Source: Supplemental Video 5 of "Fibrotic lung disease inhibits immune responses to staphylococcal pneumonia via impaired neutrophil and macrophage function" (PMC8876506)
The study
The authors give C57BL/6J mice bleomycin to cause lung fibrosis, or saline as the control, and compare how their immune cells respond to methicillin-resistant Staphylococcus aureus, including tests on isolated neutrophils.

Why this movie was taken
It is the saline (non-fibrotic) half of a pair; Video 6 shows cells from bleomycin-treated mice. Bone marrow neutrophils, stained with CellTracker Red dye (shown here as white signal), were placed in a well cut in agarose. A separate well held 100 nM WKYMVm, a formyl peptide receptor agonist used as attractant. Zeiss LSM 880 confocal, 20x objective, one frame every 18 s; the stated duration is 1.5 h, though 260 frames at that interval make about 78 min. Single panel. Cells were tracked with the TrackMate plugin in ImageJ; the magenta circles and coloured lines appear to be its spot and track overlays. No clock, scale bar or labels are visible; the large white area at the bottom and the attractant side are not labelled.

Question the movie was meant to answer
How do individual neutrophils from saline-treated mice move under agarose in a WKYMVm gradient, in what direction and how far?

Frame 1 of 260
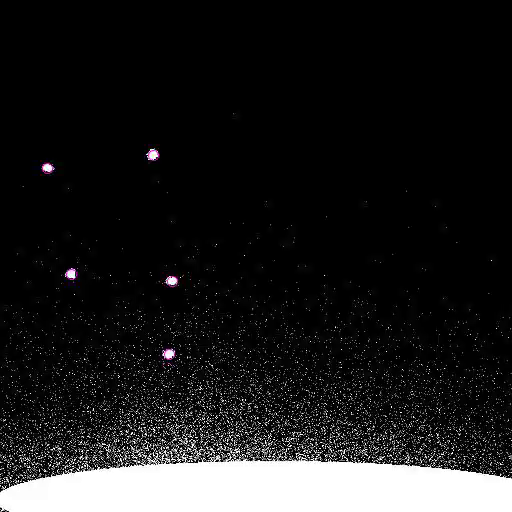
Mouse bone marrow neutrophils are being tested for their ability to find and follow a chemical gradient. Neutrophils normally sense formyl peptides from bacteria and damaged mitochondria through formyl peptide receptors, and WKYMVm engages the same receptors. From other work, these receptors signal through Gi to PI3K and Rac, which build a branched actin front on the side facing more agonist, while RhoA and myosin II contract the rear. Squeezed between agarose and the dish floor, a neutrophil crawls in an amoeboid way, with little need for strong adhesion. As WKYMVm diffuses from its well, the experiment asks whether cells from non-fibrotic mice pick a direction, hold it and travel far.

Five tracked neutrophils already lie separately beyond the broad, curved saturated area, which is probably the edge of the cell-loaded well. They either crawled out before recording began or were carried under the gel during loading; one frame cannot tell. If that is the cell well, the attractant probably lies on the opposite side, beyond the farthest cells. Each cell is compact, with no clear front or tail, although thresholded cytoplasmic dye would hide thin lamellipodia. The fine speckle thickening toward the well is too small to be cells and is probably glare or noise, so only these five report behaviour, and none has yet shown a direction.

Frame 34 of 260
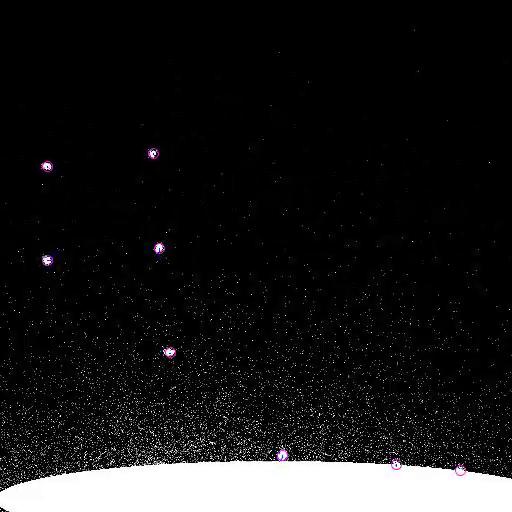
Two of the five outlying neutrophils are now crawling, so over these roughly 10 minutes the population splits into movers and non-movers. The mover nearer the middle starts after a delay, steps sideways, then turns and heads away from the well, ending about three cell diameters from its start. The other moves sideways one way, reverses in an arc, and finally dips back toward the well, so its path is much longer than its net displacement. Turning like this suggests active repolarisation, with Rac-driven actin fronts re-forming, but one wandering cell could reflect chemokinesis or a shallow gradient rather than chemotaxis.

The other three barely shift, and by the same small amount, which fits stage drift. They may be immature, damaged or not yet stimulated.

A neutrophil has just emerged at the saturated edge, supporting the idea that this is the cell well. Two further tracked spots still overlap the edge and may be emerging cells or edge detections.

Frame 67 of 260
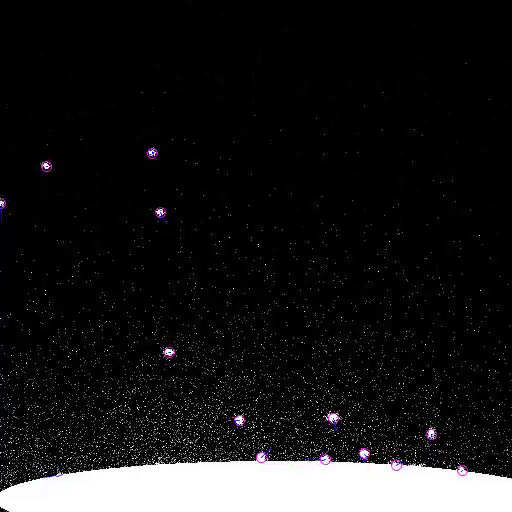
The cell well is now releasing neutrophils: several have cleared its edge in about 10 minutes, and three lead cells have advanced roughly two to four cell diameters under the gel. The rightmost edge spot noted earlier was indeed an emerging cell. Delayed, clustered exit suggests that attractant has only recently reached the well, though time needed to squeeze under the agarose could also explain it.

Leaving does not guarantee persistence. One neutrophil turned back toward the well, another crawled along its rim, and a third, at the far side, came out and then disappeared into the saturated area. Near the well the gradient is probably shallow, so Rac-driven fronts may form without a stable bias.

The two outlying movers now agree better. The central one continues away from the well, with a brief sideways stall, and the wanderer has swung round to head the same way along the field's edge. This strengthens the case for chemotaxis, but random exit from a crowded well would also spread outward. The three stationary cells still have not responded.

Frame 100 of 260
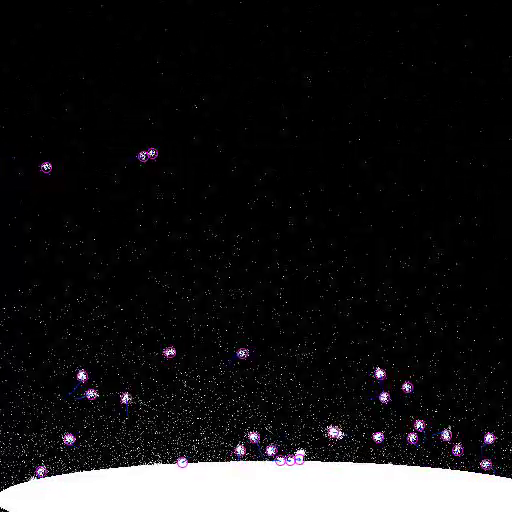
Release from the cell well has become a burst: tracked cells more than double in about 10 minutes, and most newcomers advance away from it. The left side, almost silent before, sends out a cluster whose two foremost cells meet, overlap for about a minute and then part, one pulling ahead. Whichever of the two it is has gained roughly ten cell diameters in 8 to 10 minutes, overtaking most earlier leavers. Such collective onset suggests that rising agonist has activated Gi–PI3K–Rac signalling in many neutrophils, although delayed passage under the gel remains possible.

Direction is biased but imperfect. The earlier leaders keep gaining ground with sideways drift and pauses, while one left-side cell turns and crawls sideways for about three diameters. On the right, one cell catches another and they advance close together; neutrophils elsewhere recruit followers by secreting LTB4, but a shared path would look similar.

The central outlier has crawled up beside a stationary one, so local attractant shortage poorly explains that cell's immobility; a cell-intrinsic defect is likelier. The wanderer's outward turn did not last: it reversed toward the well and left the field, weakening my earlier argument for chemotaxis.

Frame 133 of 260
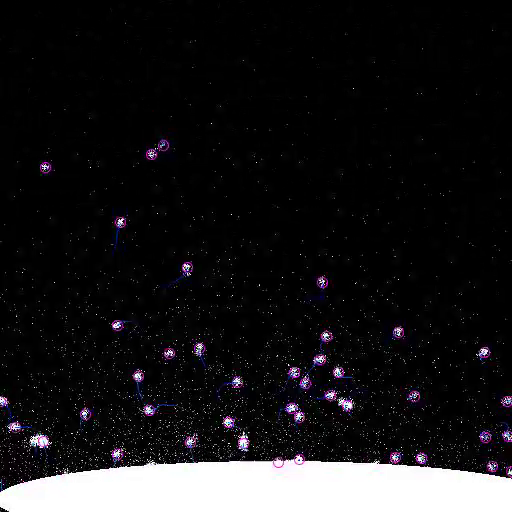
The neutrophils are now holding direction over long distances: tracked spots rise from 28 to 41 in about 10 minutes, and the left-side leader travels roughly sixteen cell diameters away from the well. Its path straightens and quickens in the second half, as expected if a persistent Rac-driven front is being steered by the agonist. One companion follows about eight diameters behind, but another advances and then turns sideways, so direction still varies between cells.

Toward the middle, an earlier leader drifts sideways for about four cell diameters before heading outward, meeting cells arriving from the well, while its former companion first turns back about two diameters toward the well and only then sets out again. The leader and the arriving cells form a loose file that later spreads out, so LTB4 relay is possible but no stable swarm forms.

The farthest mover passes its immobile neighbour, then stops and turns back. It may have desensitised its receptors or lost a clear gradient. Three cells remain immobile, even one that others crawl past, strengthening the case for a cell-intrinsic defect.

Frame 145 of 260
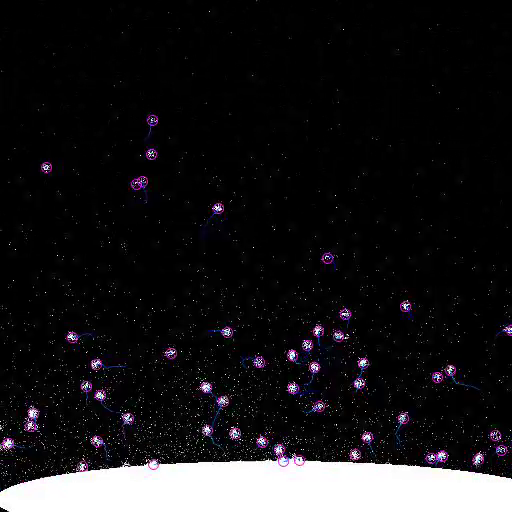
The neutrophils are still spreading outward, but over these 3 to 4 minutes they steer by repeated turns. The left-side leader advances about three to four cell diameters, veering toward its stationary neighbour and then curving back. Its companion covers about six diameters on a straighter, faster path. The farthest mover's turn back proved temporary: it slips past the stationary cell and gains about two diameters, so desensitisation or loss of the gradient now looks less likely there.

In the middle, crawling cells meet in pairs, briefly line up in an oblique file, then separate with only a modest outward gain. That weakens sustained LTB4 relay, since a swarm should tighten; crowding or brief contact guidance would suffice. Nearer the well, several cells travel sideways in opposite directions, suggesting fronts that are active but weakly biased by a shallow gradient.

Exit from the well continues, with tracked spots rising from 41 to about 50, including edge detections and a probable double count of the leader. The three stationary cells remain unresponsive.

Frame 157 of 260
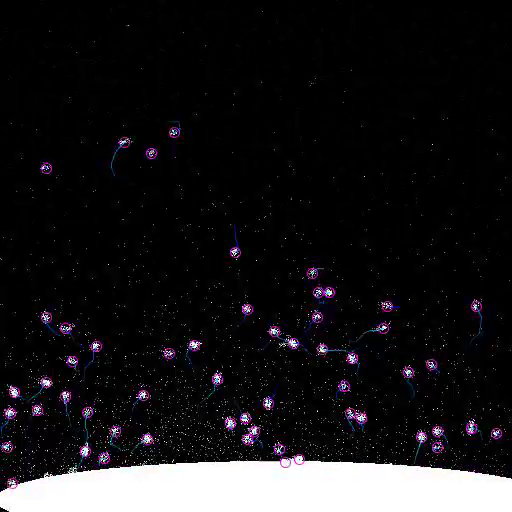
The foremost neutrophils are losing agreement about direction while cells behind them keep advancing. The left-side leader sweeps sideways, then curves outward, gaining about four cell diameters and passing its stationary neighbour. Its companion makes a U-turn and crawls about four diameters toward the well. The farthest mover also turns sideways and then slightly back, so I dismissed receptor desensitisation or a lost gradient there too early. Because the leader advances at a similar distance, cell-specific desensitisation or random front turnover fits better than simple loss of agonist, although local differences cannot be excluded.

Behind them, a right-side cell travels five to six diameters outward on a smooth path, and two central cells converge and advance together. Others nearby split sideways in opposite directions, leaving another loose oblique file; again no tightening cluster indicates sustained LTB4 recruitment.

Cells near the well still move mostly outward, but tracked spots rise only slightly, to about 55, suggesting that net entry has slowed. The three immobile cells remain unresponsive.

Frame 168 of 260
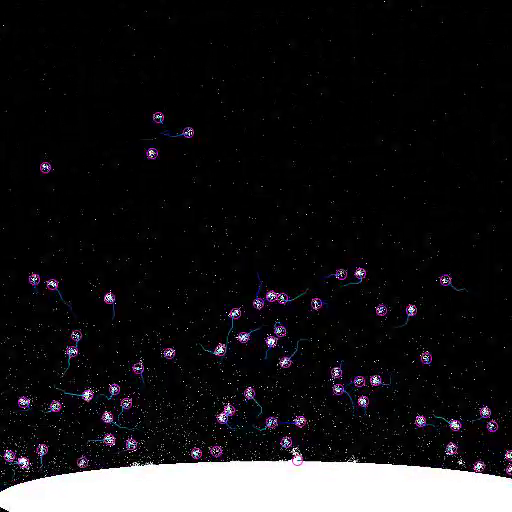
Outward bias weakens across the main body of neutrophils while the vanguard also makes little progress: in some 3 minutes the cells behind the front gain ground only about half as fast as in the previous interval, though they crawl at nearly the same speed. Some still run well. On the left, three cells at the band's front hold similar headings and gain about four diameters; a central cell behind them covers six to seven on a nearly straight path, suggesting persistent Rac-driven fronts. With others turning sideways or back, the band spreads out rather than closing up.

The cell that made the U-turn keeps crawling toward the well for about five diameters. It rejoins the band beside one neighbour that has also turned back and another that has barely advanced. LTB4 from the crowd could draw them together, but chance encounters would look the same, and a nearby pair separates sideways.

Farthest out, the leader crawls sideways into the other vanguard cell. They overlap, then separate, one heading outward and the other sideways; their identities cannot be followed securely through the contact. Repolarisation on collision is plausible.

Tracked spots rise modestly, to about 60; the three immobile cells remain unresponsive.

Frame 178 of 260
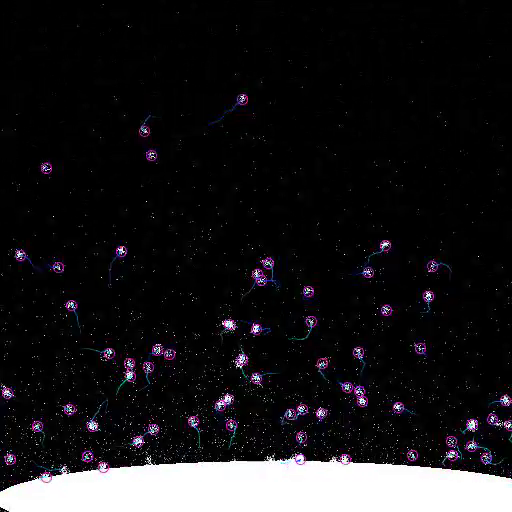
The neutrophil band keeps advancing, gaining roughly two to four cell diameters at its front in 3 minutes, and the vanguard stall was not shared: one of the two cells that collided crawls five to six diameters obliquely outward. The other turns sideways and back, so a persistent actin front is probably a cell-by-cell state here.

Opposite headings also coexist at the same distance. In the middle, outward crawlers meet neutrophils travelling sideways or toward the well, and two pairs now overlap; the attractant gradient alone does not explain this.

On the left, several cells approach an immobile neutrophil together. One stops beside it and stays about a minute and a half, while others gather within a few diameters. In other work, dying neutrophils seed LTB4-driven swarms, so this deserves watching, but the shared outward-slanting route could bring them there by chance. The other immobile cells attract nobody.

Two new leavers head straight out, yet tracked spots barely rise, so net entry remains slow.

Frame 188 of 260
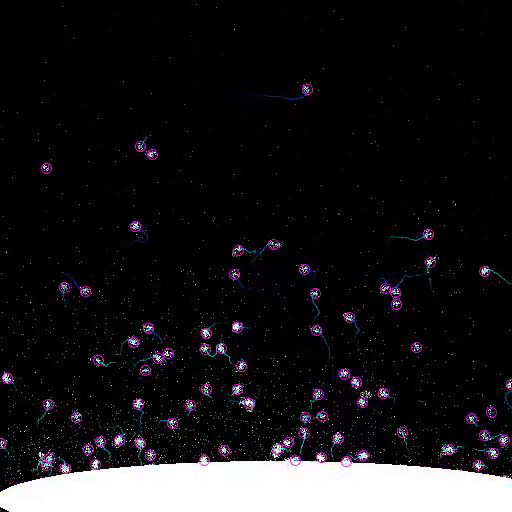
Outward bias is weakening through the whole neutrophil band, while the cells keep crawling, so motility outlasts directional bias. Average outward gain falls below that of the previous interval, most steeply at the front, where headings are mixed: some cells still run outward, others turn back, and the farthest covers about six diameters almost entirely sideways. Three central cells gain two to three diameters almost in file. In the middle of the front, two neutrophils overlap and then part in opposite directions. Fading gradient sensing, desensitised receptors or contact-triggered repolarisation could all explain this.

The possible swarm on the left does not develop. The visitor leaves the immobile neutrophil and heads outward, another takes its place, and a third crawls away, which argues against sustained LTB4 recruitment. The second vanguard cell also drifts back beside an immobile neighbour, so I can no longer say that those cells have no company. On the right, three cells gather loosely, partly by turning back.

Tracked spots rise from about 64 to 77, with fresh outward tracks near the well, so release has probably picked up again, although edge detections inflate the count.

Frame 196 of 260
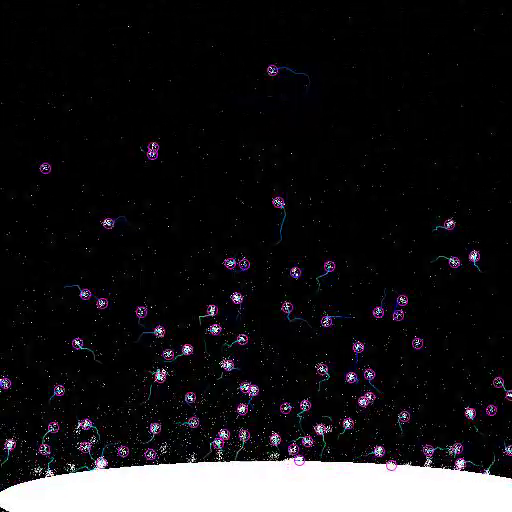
The front of the neutrophil band has stalled as a group, with outward and backward moves nearly cancelling, while the cells behind it advance strongly. Yet lateral crawling there proves reversible in some neutrophils, so sideways motion need not mean lasting loss of guidance. In about 2.5 minutes, one of the two central cells that had parted turns outward and gains about four diameters on a nearly straight path. That favours temporary front turnover, or repolarisation after contact, over permanent receptor desensitisation there. Its former partner instead dips back and pairs with another cell. The farthest neutrophil steps outward, then swings back sideways for about three diameters, so its heading remains unstable.

Behind them, a central cell advances over two diameters while two nearby cells crawl sideways. On the left, two neutrophils drift together sideways and slightly toward the well. Another crawls past the immobile cell inside the band and keeps going, further weakening the swarm idea. The second vanguard cell now overlaps its own immobile neighbour, but a lone contact says little.

Tracked spots stay near 76, although untracked bright patches at the rim may be emerging cells.

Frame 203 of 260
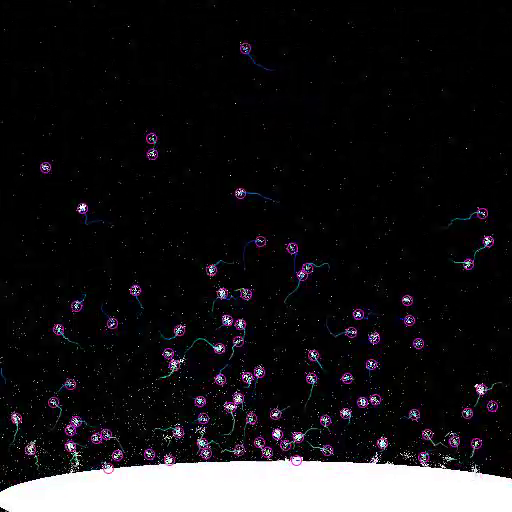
Neutrophils stay polarised and fast while their headings keep turning over, so speed and steering remain only loosely coupled. In about two minutes, the farthest cell switches from lateral crawling to an oblique outward run of roughly three diameters. The central cell that had just resumed outward travel veers sideways for about as far. Opposite switches in neighbouring front cells fit unstable Rac-driven fronts better than one uniform fading of the gradient.

Contacts stay brief. The central pair separates, one cell running outward about two diameters before curling sideways, the other moving sideways and slightly back. Just behind, an outward runner closes on a sideways crawler. The second vanguard cell leaves its immobile neighbour and edges outward, further weakening the swarm idea.

Attractant bias survives deeper in the band, where several central cells gain two to three diameters, but two left-side cells crawl toward the well. Tracked spots reach the low eighties, suggesting continued release, though edge detections fluctuate.

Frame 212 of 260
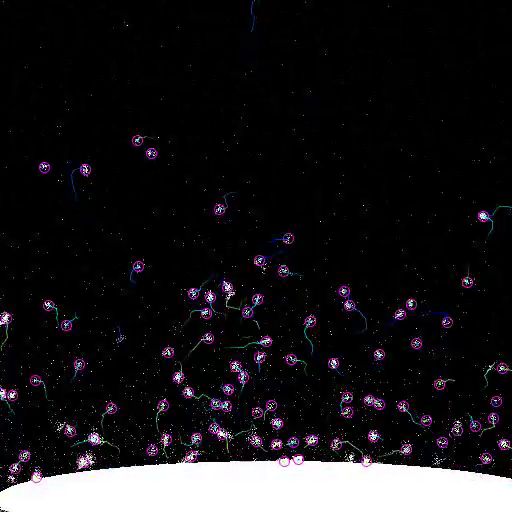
Attractant bias still drives long runs, but it does not hold the whole front. In nearly three minutes, the farthest neutrophil keeps its outward front, advances about four diameters and leaves the field, while a central front cell does the reverse, stepping sideways and then turning back toward the well.

Behind that cell, four neutrophils converge into an oblique file. Two pass one another and separate in opposite sideways directions, so the contact again forms no swarm; probably each cell simply keeps its own Rac-driven front. The loose right-side trio disperses too: one leaves sideways, one moves outward then sideways, and one turns back.

Persistence and direction are clearly separable here: one mid-band cell crawls about four diameters almost straight sideways, while another gains three outward and two right-of-centre cells advance in tandem. The left side is just as divided: several cells retreat one to three diameters, but several others gain two to four, the foremost running up close to an immobile outlier. The second vanguard cell edges sideways off its own immobile neighbour and comes to a halt about two diameters away. Tracked spots edge into the mid-eighties, with cells still emerging at the rim. The remaining immobile neutrophils stay unresponsive.

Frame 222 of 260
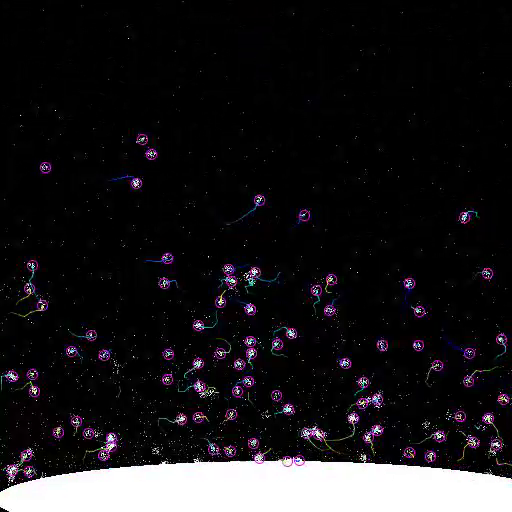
The neutrophils regain outward bias at parts of the front, supporting temporary steering errors over lasting desensitisation. In three minutes, the central front cell that had turned toward the well dips about one diameter further, then swings into an oblique outward run of more than four. Its neighbour gains about two. At the left edge, a cell crawls about four diameters outward with two followers, while the cells behind the front now advance less steadily than before.

Just behind the central front, six or seven neutrophils gather within a few diameters, some arriving sideways or from farther out. This is the densest knot there so far, and brief LTB4 attraction is possible, but it loosens as one cell crawls back toward the well.

A left-side vanguard cell runs about five diameters sideways toward the far pair, while a right-side cell retreats about three. Persistence therefore still outlasts guidance. The mobile member of that far pair, which crawled actively earlier, has barely moved for these three minutes, so it may have lost polarity. Near the well, one neutrophil curves from sideways to outward. Tracked spots hold in the mid-eighties, and the immobile cells remain unresponsive.

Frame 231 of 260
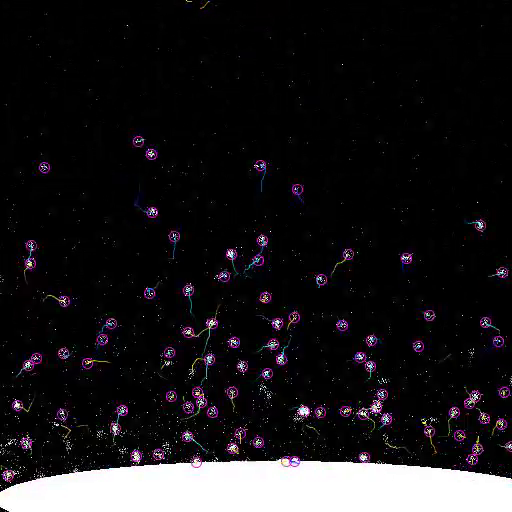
Outward bias strengthens across much of the front, as expected if most neutrophils still read the gradient while individual Rac-driven fronts make errors. In just under three minutes, the central front cell straightens its course and gains about three diameters, and its neighbour gains two. The knot behind them opens outward, several members advancing about two to three diameters, so its crowding was probably convergence on a route rather than an LTB4 swarm.

One knot member instead crawls toward the well until it meets an outward runner. The runner keeps going, while the retreating cell turns sideways. This suggests contact can redirect one front without disturbing another, although a spontaneous turn is possible.

Guidance still fails locally: the left-side vanguard cell abandons its sideways run and dips over two diameters toward the well, and the third cell of the left-edge file turns sideways. A neutrophil briefly appears at the far edge, perhaps the earlier escapee returning. Tracked spots stay in the mid-eighties, and the immobile cells remain unresponsive.

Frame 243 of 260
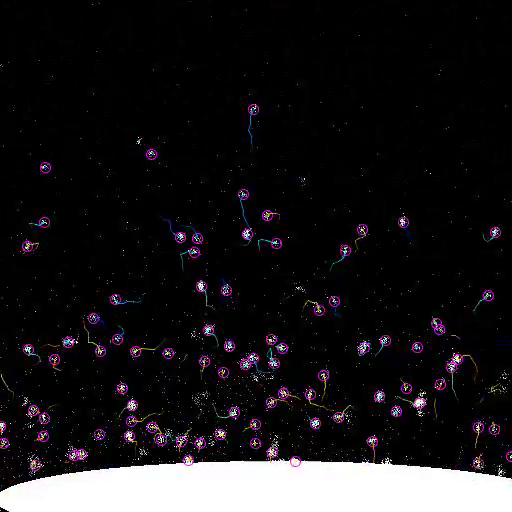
Most neutrophils still gain ground outward, but the cells just behind the foremost runner split between outward runs and errors. In about 3.6 minutes, the central front cell steps sideways about one diameter, then runs nearly straight outward for about five, consistent with a stable Rac-driven front. Its neighbour stalls after about one, so nearby cells at similar distance respond differently. Of the opened knot behind them, one member gains about four diameters, another advances then turns sideways, and two touch and separate.

Left of centre, the vanguard cell keeps dipping toward the well and meets two cells that had been crawling outward and have veered sideways. Attraction by LTB4 or chance could explain this trio. Deeper in the band, about five cells tighten into overlapping contact, then loosen within roughly a minute, again without forming a swarm.

Two right-side cells gain two to three diameters, while one on the left retreats smoothly and obliquely for about six, the longest retreat on that side: a stable front can also carry a cell the wrong way. The arrested vanguard cell has not resumed crawling. Tracked spots stay in the mid-eighties, and the three outlying immobile cells remain unresponsive.

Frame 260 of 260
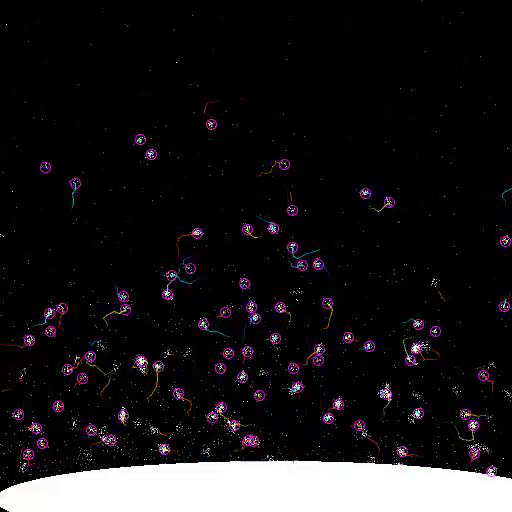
Neutrophils end the recording still polarised and motile, but the front no longer gains ground as a group: over the last five minutes cells more than about fifteen diameters out average almost no outward progress, while those nearer the well still advance. The central front cell abandons its straight run, crawls sideways about four diameters and then dips roughly two toward the well, while the next cell gains about three outward, slanting sideways. Such differences fit turnover of individual Rac-driven fronts; a shallower gradient far out or desensitisation could explain the group stall.

The left-of-centre trio drifts toward the well and meets an outward crawler. Two cells overlap briefly, then one emerges outward, probably the crawler, so the contact again forms no swarm. The deeper knot stretches into a file and splits. On the right, two cells advance, pass and part in opposite directions.

Tracked spots plateau near eighty, the three outliers never respond, and the arrested vanguard cell stays put. Overall, most cells from saline-treated mice spread away from their well with frequent steering errors. With the attractant side unlabelled, this supports chemotaxis without excluding random dispersal, and says nothing about fibrosis by itself.

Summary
Bone marrow neutrophils sense WKYMVm through formyl peptide receptors. In other work, Gi–PI3K–Rac signalling then builds an actin front and myosin II contracts the rear, letting them crawl under agarose. Here, five cells lay outside the presumed cell well at the start; two were crawling by 10 minutes (frame 34), when the first new cell cleared the rim. Several had left by about 20 minutes, and release became a burst by 30 minutes, possibly because agonist arrived or because squeezing under the gel took time. By 40 minutes (frame 133), a leader had gained about sixteen cell diameters in 10 minutes.

From 47 to 78 minutes, the population became a broad band that spread outward. Individual fronts ran outward, turned sideways or reversed, often recovering later. Motility outlasted steering: crawling speed stayed near 0.8–1 diameter per minute, but average outward gain fell from about 0.6 to 0.3 diameter per minute, and the share of outward steps from over 80% to under 65%. Contacts formed no lasting swarm. Tracked spots plateaued near eighty, but dimming cells and untracked patches make that a poor measure of release. Three outliers never moved: two are tracked to the end and the third to frame 259.

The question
The movie answers this partly. Most neutrophils move outward from the presumed cell well, with frequent sideways and backward excursions. Good runs reach about 1.5 diameters per minute. By frame 178 about a quarter are beyond 15 diameters from the rim, and at frame 260 the farthest mover is over 30 away. Another leaves the field near frame 210, but it had collided with a second vanguard cell, so its origin is uncertain. Frames 100–133 show persistence best; frames 178–260 show steering errors. This movie alone cannot exclude random dispersal, because the attractant side is unmarked. The paper's saline low-magnification pair makes it less likely: hundreds of cells leave the side facing WKYMVm within three hours, but only a handful leave the back. Missing scale and escaping cells prevent exact distances. In Video 6, from bleomycin-treated mice, many cells already lie outside the well at the start and tracked cells are slower with little net outward gain, but one field each, starting from such different states, is not a test.

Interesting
1. Neighbouring front neutrophils change heading independently (frames 188–260), and group bias declines while speed persists. In neutrophil-like cells, local inhibition of Rac at the leading edge destabilises the front and lets it explore (PMC10553818), so such turnover may be part of normal steering; a flattening gradient or desensitisation could add the group decline. Moderate confidence. Image a Rac or PI3K reporter alongside a fluorescent tracer of the gradient, and compare uniform WKYMVm.

2. Some neutrophils stay immobile while others crawl past. They could be immature, dead or lacking receptor; a cell-intrinsic cause is likely, the type unknown. Stain for viability, Ly6G, CXCR2 and formyl peptide receptors, then add a second attractant such as CXCL2. One vanguard cell that had crawled actively stops beside an immobile outlier near frame 210 and stays there for the remaining 15 minutes. That is a real arrest; whether contact, desensitisation or damage caused it is unknown. Calcium and viability imaging could test this.

3. Neutrophils converge into files and knots that disperse, sometimes with one cell turning after contact (frames 178–243). Brief LTB4 attraction, contact-triggered repolarisation or crowding could explain this; confidence is low. In zebrafish wounds, LTB4 synthesis was activated mainly in clustered cells at the wound core, not in single migrating ones (PMC7372224), which fits the absence of swarms here. Block BLT1 or LTB4 synthesis, vary cell density, and compare turning after contacts with turning by isolated cells.

